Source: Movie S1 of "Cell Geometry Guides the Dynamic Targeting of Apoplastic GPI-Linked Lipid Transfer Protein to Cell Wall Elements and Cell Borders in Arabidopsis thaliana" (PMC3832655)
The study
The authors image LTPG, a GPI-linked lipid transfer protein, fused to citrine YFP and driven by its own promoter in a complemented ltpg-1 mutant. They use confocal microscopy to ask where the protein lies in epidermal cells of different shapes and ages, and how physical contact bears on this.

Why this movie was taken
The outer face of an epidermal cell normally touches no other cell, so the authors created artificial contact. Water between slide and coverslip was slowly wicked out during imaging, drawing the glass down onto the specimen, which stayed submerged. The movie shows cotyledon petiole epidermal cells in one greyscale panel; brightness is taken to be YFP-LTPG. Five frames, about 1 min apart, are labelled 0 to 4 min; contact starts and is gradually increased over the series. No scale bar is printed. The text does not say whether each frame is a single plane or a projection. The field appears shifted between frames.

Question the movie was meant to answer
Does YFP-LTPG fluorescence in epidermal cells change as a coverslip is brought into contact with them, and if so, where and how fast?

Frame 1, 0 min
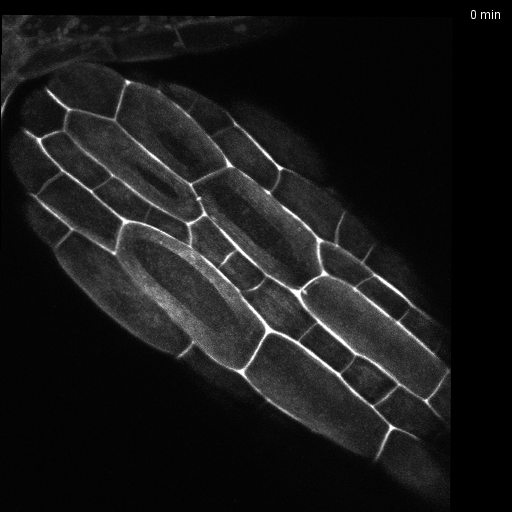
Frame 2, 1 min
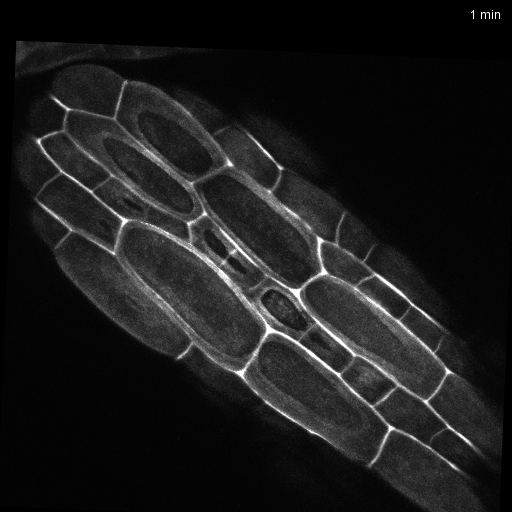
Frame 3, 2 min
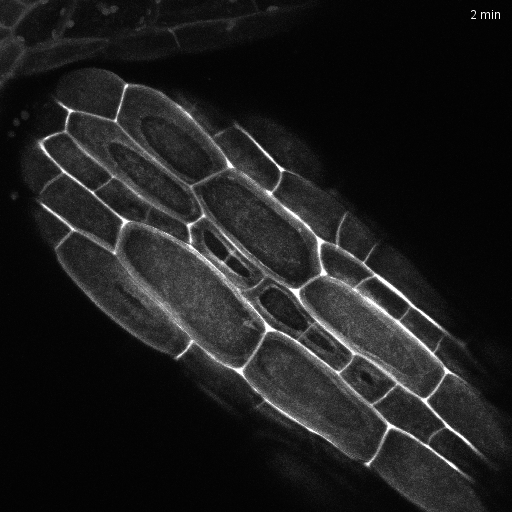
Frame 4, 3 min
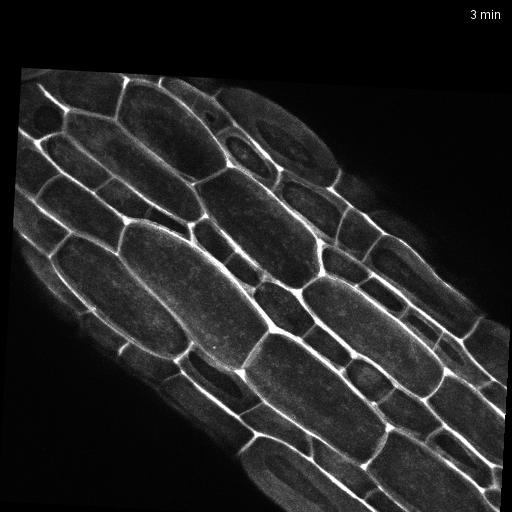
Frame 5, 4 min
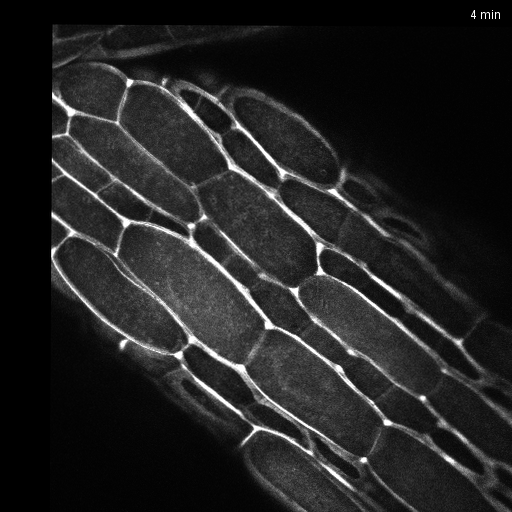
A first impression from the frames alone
A sharp LTPG-poor patch with a bright inner margin spreads across each outer face and ends at the cell's own borders. The frames show ovals poorer in YFP-LTPG, each bounded by a bright rim that lies inside the side wall. The patches widen and the rim merges with the side walls, and flank cells then repeat the sequence. Inference: touch by an inert surface, with no living neighbour, may be enough to move an apoplastic GPI-anchored protein to the edge of contact within about a minute. The cell border could then be simply the final edge of contact, which would account for the normal border enrichment without targeted secretion. Sectioning a dome, or membrane curving away at the margin, could also give ovals and rims.

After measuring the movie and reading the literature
Glass contact pushes surface protein toward cell edges
Where glass presses on rounded leaf-stalk skin cells, a lipid carrier in the cell wall space becomes scarce in the touched area and often forms a bright edge around it within about a minute, which is the result the source paper itself reports and models.

This movie cannot by itself show that protein moved. It has no second marker, no view of the glass and no depth series, its first frame already contains ovals, and frame-wide brightness shifts and saturation prevent a balance of signal.

What can be seen is as follows. The outer wall of each cell bulges as a dome, and a dim oval appears on it in at least one frame in 8 of 8 large cells examined by eye. The 6 central cells show it by frame 2. The 2 flank cells show it later, as expected if glass reaches lower cells last (inference). Widening was measured cleanly in 2 of 8 cells: in B the face reaches core level 16-18 px from the border in frame 1 and 4-6 px in frame 5, and F behaves alike. A does not widen steadily.

The bright inner margin is clear in some profiles, such as B in frame 2 (core about 33, rim about 120, separate wall). An automatic test finds it above background only in frame 2, at 20 of 80 positions against 6-9 of 80 in other frames, and it misses a visible oval. A rim on every oval is therefore not shown. Outer wall bands brighten in 4 of 4 usable cells from frame 1 to 5, but relative to the core the gain holds only to frame 4.

The claim that the patch ends at the cell's own border fails. Peak brightness falls in 4 of 5 end walls and their contrast in 5 of 5, while 7 of 9 side walls hold or rise and 2 fall. The paper's montage from this movie marks such crossings.

The paper supplies the missing tests in other samples. Clear zones lie on flattened faces, and GFP-PIP2A, FM4-64 and propidium iodide do not clear, although two of these panels are from hypocotyl. That makes sectioning alone unlikely. Passive flow remains a hypothesis, drawn by the authors as a balloon in a box with the coverslip case included. They favour curvature over touch itself; the movie separates neither.

The text already states clearing from the highest point outward, whole-face exclusion at the end, and reversal within 30-60 s. The nearest other study opened, PMC2435237, sees cytoplasm gather beneath a needle, a different response. Searches found no independent report.

Verdict: real, but published from this very movie. Nothing is established as new; the end-wall contrast rests on few hand-picked walls with overlapping ranges.

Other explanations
1. Optical sectioning of a dome, or a steep margin looking brighter. For: the file does not show whether frames are planes or projections; face brightness shifts frame-wide; the rim test is only above background in frame 2. Against: side walls and uncleared face outside the oval are visible together; FM4-64 imaged with YFP-LTPG stays continuous where YFP-LTPG drops. About 0.07 as sole cause; likely adds to rim brightness. Not testable in this movie.
2. General displacement of membrane or wall. Against: GFP-PIP2A, FM4-64 and PI do not clear. Below 0.05.
3. Active touch response. For: touch reorganises cytoplasm within 3-5 min (PMC2435237). Against: the source reports faster, reversible clearing that follows contact geometry. About 0.1 as the mechanism of exclusion.
4. Bleaching or quenching. Against: core brightness is higher in frame 5 than frame 1 in A, B, C and F (4 of 4 usable masks). About 0.05; local pH is untested.
5. Wall flattening or curvature, not touch itself. Not separable here; it is the authors' own preferred view.

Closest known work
PMC3832655 (source, opened): same movie, same clearing and rims, same passive geometry-based explanation for normal border enrichment. It differs from the reader by reporting that clearing crosses shared walls.
PMC2435237 (opened, selected passages): needle touch on Arabidopsis cotyledon epidermis; similar tissue and minute scale, but actin, ER, peroxisomes and tubulin gather under the contact, whereas here an apoplastic protein leaves it.
PMC7084707 and PMC4911556 (not opened; search openings only): LTPG function and location, no contact clearing in the openings shown.
Left as new: nothing established.

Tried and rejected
Thresholded patch areas leaked through walls and were not used. Summed signal per cell was rejected as a conservation test. Masks for G frame 2, E frame 5 and D frames 1-2 were discarded. The automatic rim test was too weak to confirm rims cell by cell: 20/80 in frame 2 against 6-9/80 in the other frames, with a miss in D and hits in G. My earlier statement that all side walls hold or rise was narrowed after more walls were measured: 2 of 9 fall. Searches found no independent report of contact clearing of LTPG.

